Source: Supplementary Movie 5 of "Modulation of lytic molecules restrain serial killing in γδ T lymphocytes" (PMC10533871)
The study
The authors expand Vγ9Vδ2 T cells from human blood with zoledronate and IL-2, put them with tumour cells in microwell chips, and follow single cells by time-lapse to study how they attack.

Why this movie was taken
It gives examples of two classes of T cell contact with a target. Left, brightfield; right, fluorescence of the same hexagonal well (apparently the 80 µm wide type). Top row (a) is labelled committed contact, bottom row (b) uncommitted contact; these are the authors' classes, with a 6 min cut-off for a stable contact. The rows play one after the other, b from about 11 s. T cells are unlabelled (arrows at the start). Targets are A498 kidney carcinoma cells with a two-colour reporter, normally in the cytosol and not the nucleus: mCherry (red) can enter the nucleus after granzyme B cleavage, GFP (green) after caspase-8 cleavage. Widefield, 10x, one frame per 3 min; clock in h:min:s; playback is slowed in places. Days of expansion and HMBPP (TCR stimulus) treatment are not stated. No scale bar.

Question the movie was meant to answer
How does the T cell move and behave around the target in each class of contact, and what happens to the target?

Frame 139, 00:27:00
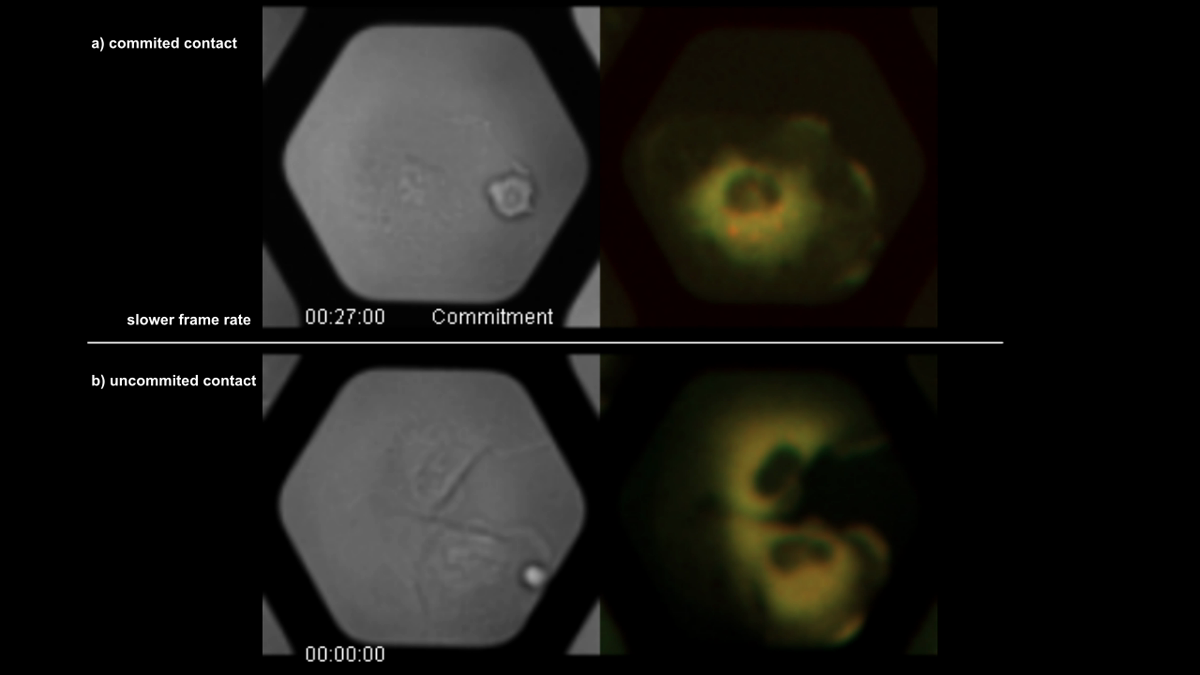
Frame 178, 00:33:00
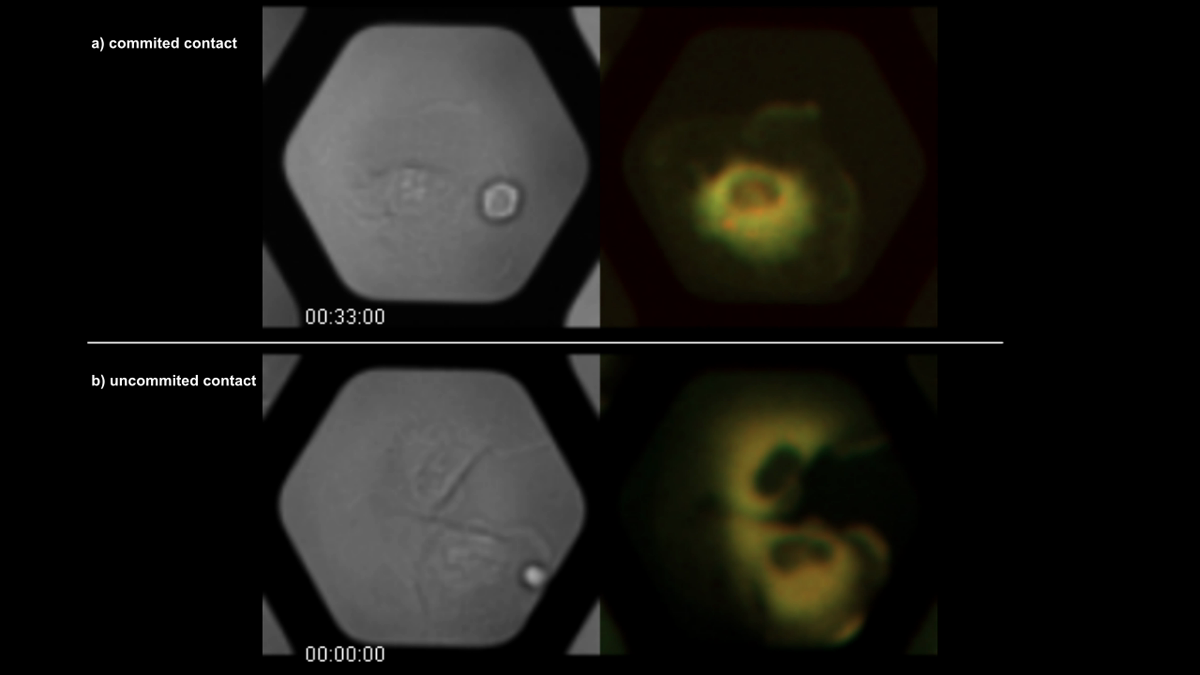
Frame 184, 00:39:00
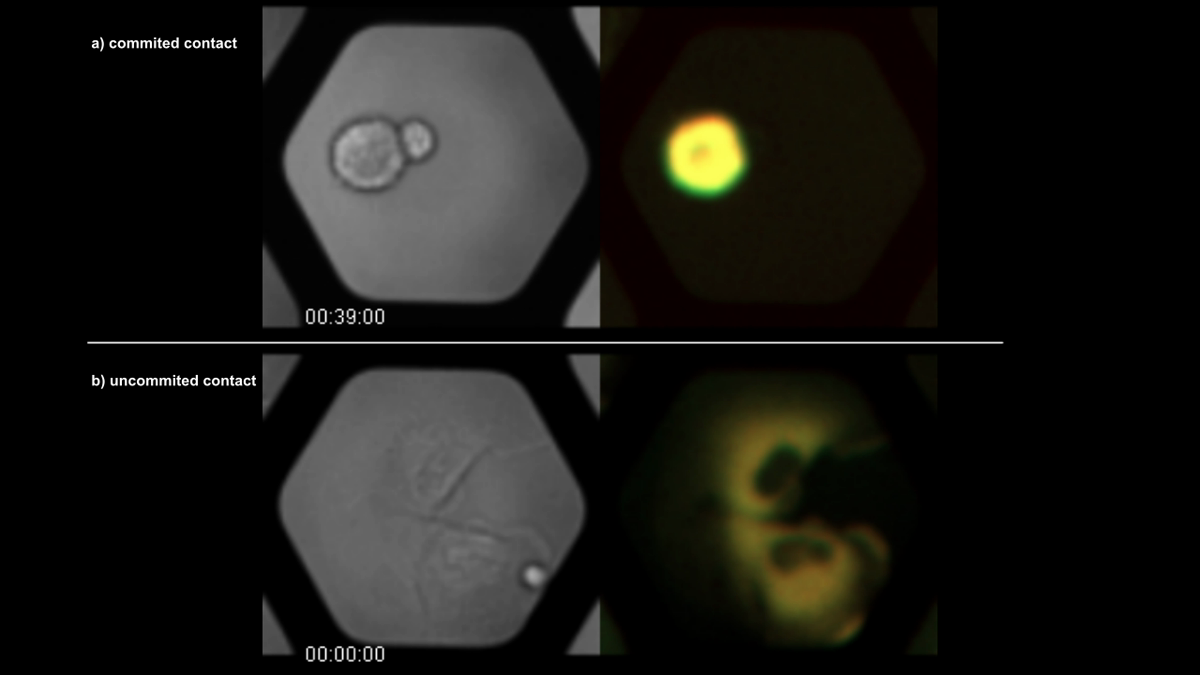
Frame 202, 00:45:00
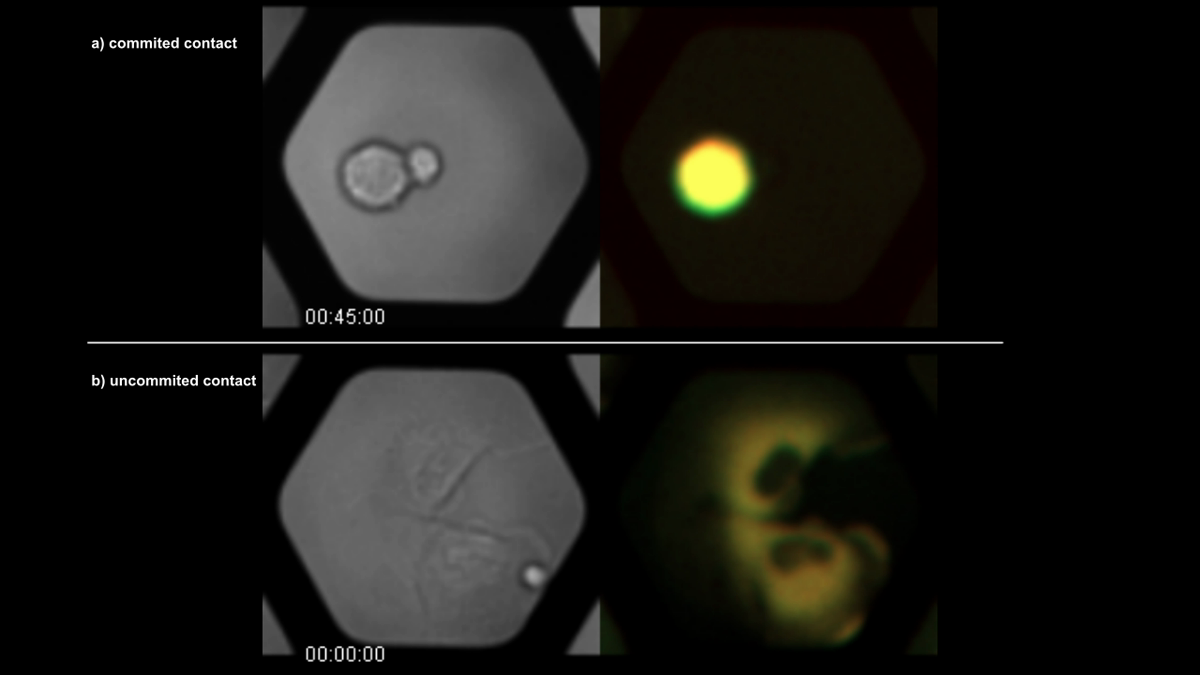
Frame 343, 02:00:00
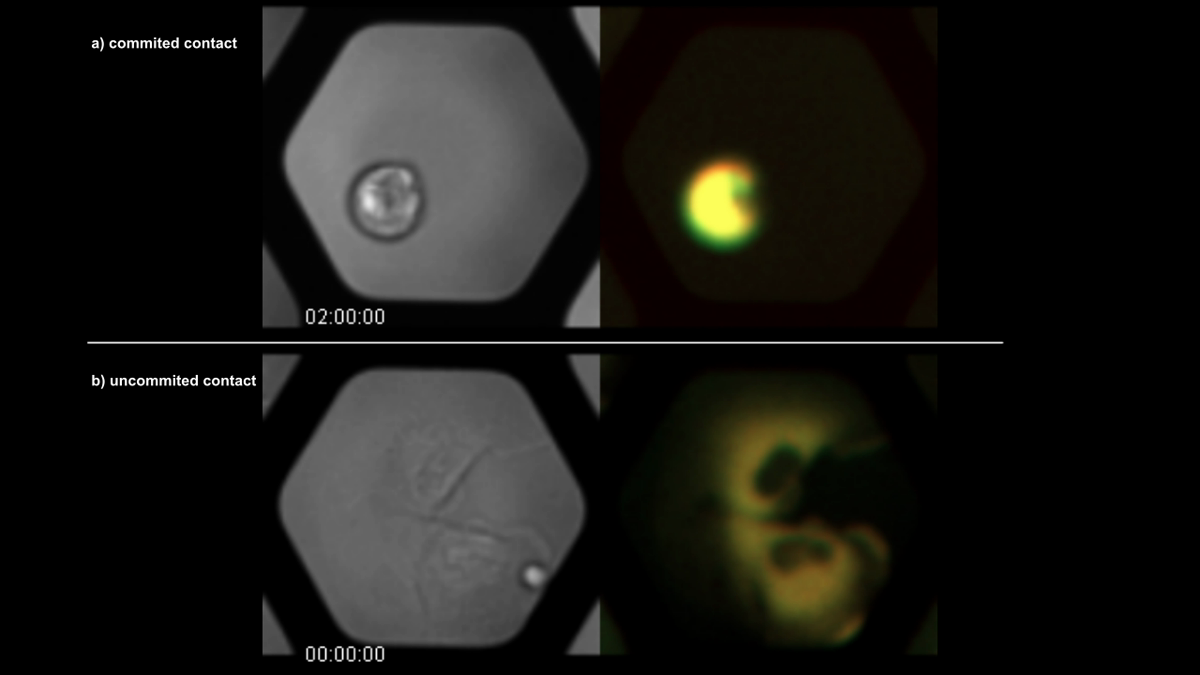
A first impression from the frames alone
Nucleus fills equally with mCherry and GFP before collapse, but not in the contracting neighbour that survives. Seen: nuclear signal rises in both fluorophores together before rounding, in the committed target (24-33 min, to about 0.67 and 0.61 of cytosol) and in the uncommitted target (3:09-3:27, to about 0.7), while each is still at least partly spread. The neighbour contracts strongly at 4:30-4:33, squeezing its nucleus, yet that nucleus stays dark. Known: the reporter should enter by fluorophore, mCherry for granzyme B and GFP for caspase-8. Inference: thickening cytosol remains possible, but the neighbour shows that contraction alone need not fill the nucleus. Alternatives are simultaneous cleavage at both sites, or a route the reporter was not built to show, such as leakier nuclear pores or envelope after calcium influx or caspase activity. It may be an early sign of commitment to collapse.

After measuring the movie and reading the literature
Both reporter colours enter dying cells' nuclei together
In the two attacked tumour cells of this movie, both reporter colours brighten together over the nucleus minutes before collapse while one contracting neighbour's nucleus stays dark, a pattern the authors already list as 'double positive' death, and which may come partly or wholly from cells getting thicker under a blurry microscope.

A498 targets carry GFP and mCherry that are kept out of the nucleus. Granzyme B should free mCherry, caspase-8 GFP. The first reader saw both enter together before collapse in both targets of Movie 5, but not in a neighbour that contracted.

The brightening is there, in 2 of 2 targets. In the committed target the nucleus-to-cytosol ratio holds at 0.46-0.49, then climbs from the 24 to 27 min step to 0.79 (red) and 0.71 (green) at 36 min, one frame before it is round. In the uncommitted target it goes from 0.47 to 0.83 (red) and 0.56 to 0.87 (green). Nuclear signal rises 2.3-2.9-fold, cytosol about 1.6-fold. The one neighbour stays at 0.28-0.47 while squeezed. The measure can tell one-colour entry: in the caspase-8 example green rises and the red ratio does not. Total fluorescence is flat and unclipped before rounding.

Whether this is entry is not settled. The tests that would decide (confocal, volume dye, uncleavable reporter, inhibitors) cannot be run here. The one available test, compact cells that recover, came out partly against: 2 of 2 such cells in Movie 1b read 0.55-0.72 in both colours while compact and 0.28-0.44 when spread, though a clipped ring inflates the first values. The uncommitted nucleus also lies near the cell edge, where a stricter ring shows no clean rise. In favour, the nucleus outruns its cytosol, and the committed target jumps at 27 min with about 8% of spread area lost. I put true entry at about 60%. The route, two cleavages or loss of nuclear exclusion, is untested.

The paper already has the phenomenon. It names 'double positive' deaths, shows one in Movie 3a (0.51-0.57 rising to 0.94 with flat cytosol), plots them in Supplementary Fig. 3h and proposes nuclear membrane rupture for its unknown deaths. Scoring was by eye at 10x widefield; a related reporter paper calls confocal ideal for this reason. Envelope rupture under CTL attack and early nuclear leak are known.

Of 7 kills examined, 4 show a dual rise, one is mainly red, one green, one collapses with none seen. One of the 4 is the authors' 'slow collapse without nuclear stain' clip (Movie 3b; red start near display black, so its fold is inflated). In that single cell the class boundary may be visual; this is a caution, not a mechanism. Overall: a sound observation, an ordinary case of a class in the source paper, low interest.

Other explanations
1. THICKENING / widefield glow only (about 40%). For: 10x widefield; rise tracks contraction; 2 of 2 compact surviving cells in Movie 1b read 0.55-0.72. Against: nucleus outruns cytosol; committed target reaches 0.63/0.58 with ~8% of spread area lost; neighbour stays dark, but it elongates and does not round, so it is an imperfect control (n = 1).
If entry is real (about 60%):
2. CLEAVAGE AT BOTH SITES (about 30%). For: the caption of Movie 3 says both are cleaved; green also rises in granzyme B death (0.53 to 0.73, Movie 1a). Against: PMC6092488 found no caspase-8 activation by granzyme B. Untested: inhibitors.
3. NUCLEAR LEAK, rupture or failed export of uncleaved reporter (about 30%). For: near-equal colours; the paper invokes nuclear membrane rupture for granulysin and its unknown deaths; early leak is known (PMC7184752). Against: red leads slightly; no envelope marker. Untested.
4. Clipping, bleaching or duplicated frames as sole cause (<5%, counted within rival 1): total flat, no clipping before rounding; repeats removed.

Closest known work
Nearest: PMC10533871 (source, opened): same phenomenon named, shown and counted. Left as new: only a nucleus-to-cytosol trace for two more cells with one neighbour.
PMC6092488 (opened, passages): same family of NES reporters under NK attack; nuclear signal about 20 min before death; two granzyme B reporters rise together; calls confocal ideal to avoid cytosol above and below the nucleus. Differs: NK cells, HeLa, confocal.
PMC8410835 (opened, passages): perforin-dependent, reversible nuclear envelope rupture after CTL contact, seen as NLS-GFP leaking out. Differs: cells, direction, reversible.
PMC7184752 (opened, review passages): caspase-dependent and early caspase-independent nuclear leak in apoptosis, including entry of 104 kDa 4xCherry. Differs: not killer-cell attack.

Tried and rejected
First automatic pass used wrong nuclear centres for Movie 1b and for the neighbour at frames 1043 and 1095, giving false high ratios; centres were re-placed by eye and re-measured. In a check, frame 469 of the lower cell (1.01) missed the nucleus and was ignored. Movie 3c collapses in one interval with the nucleus still dark just before: a case against. Granulysin cells were too small and thin to score. Disk placement is manual with local refinement and was not done blind.

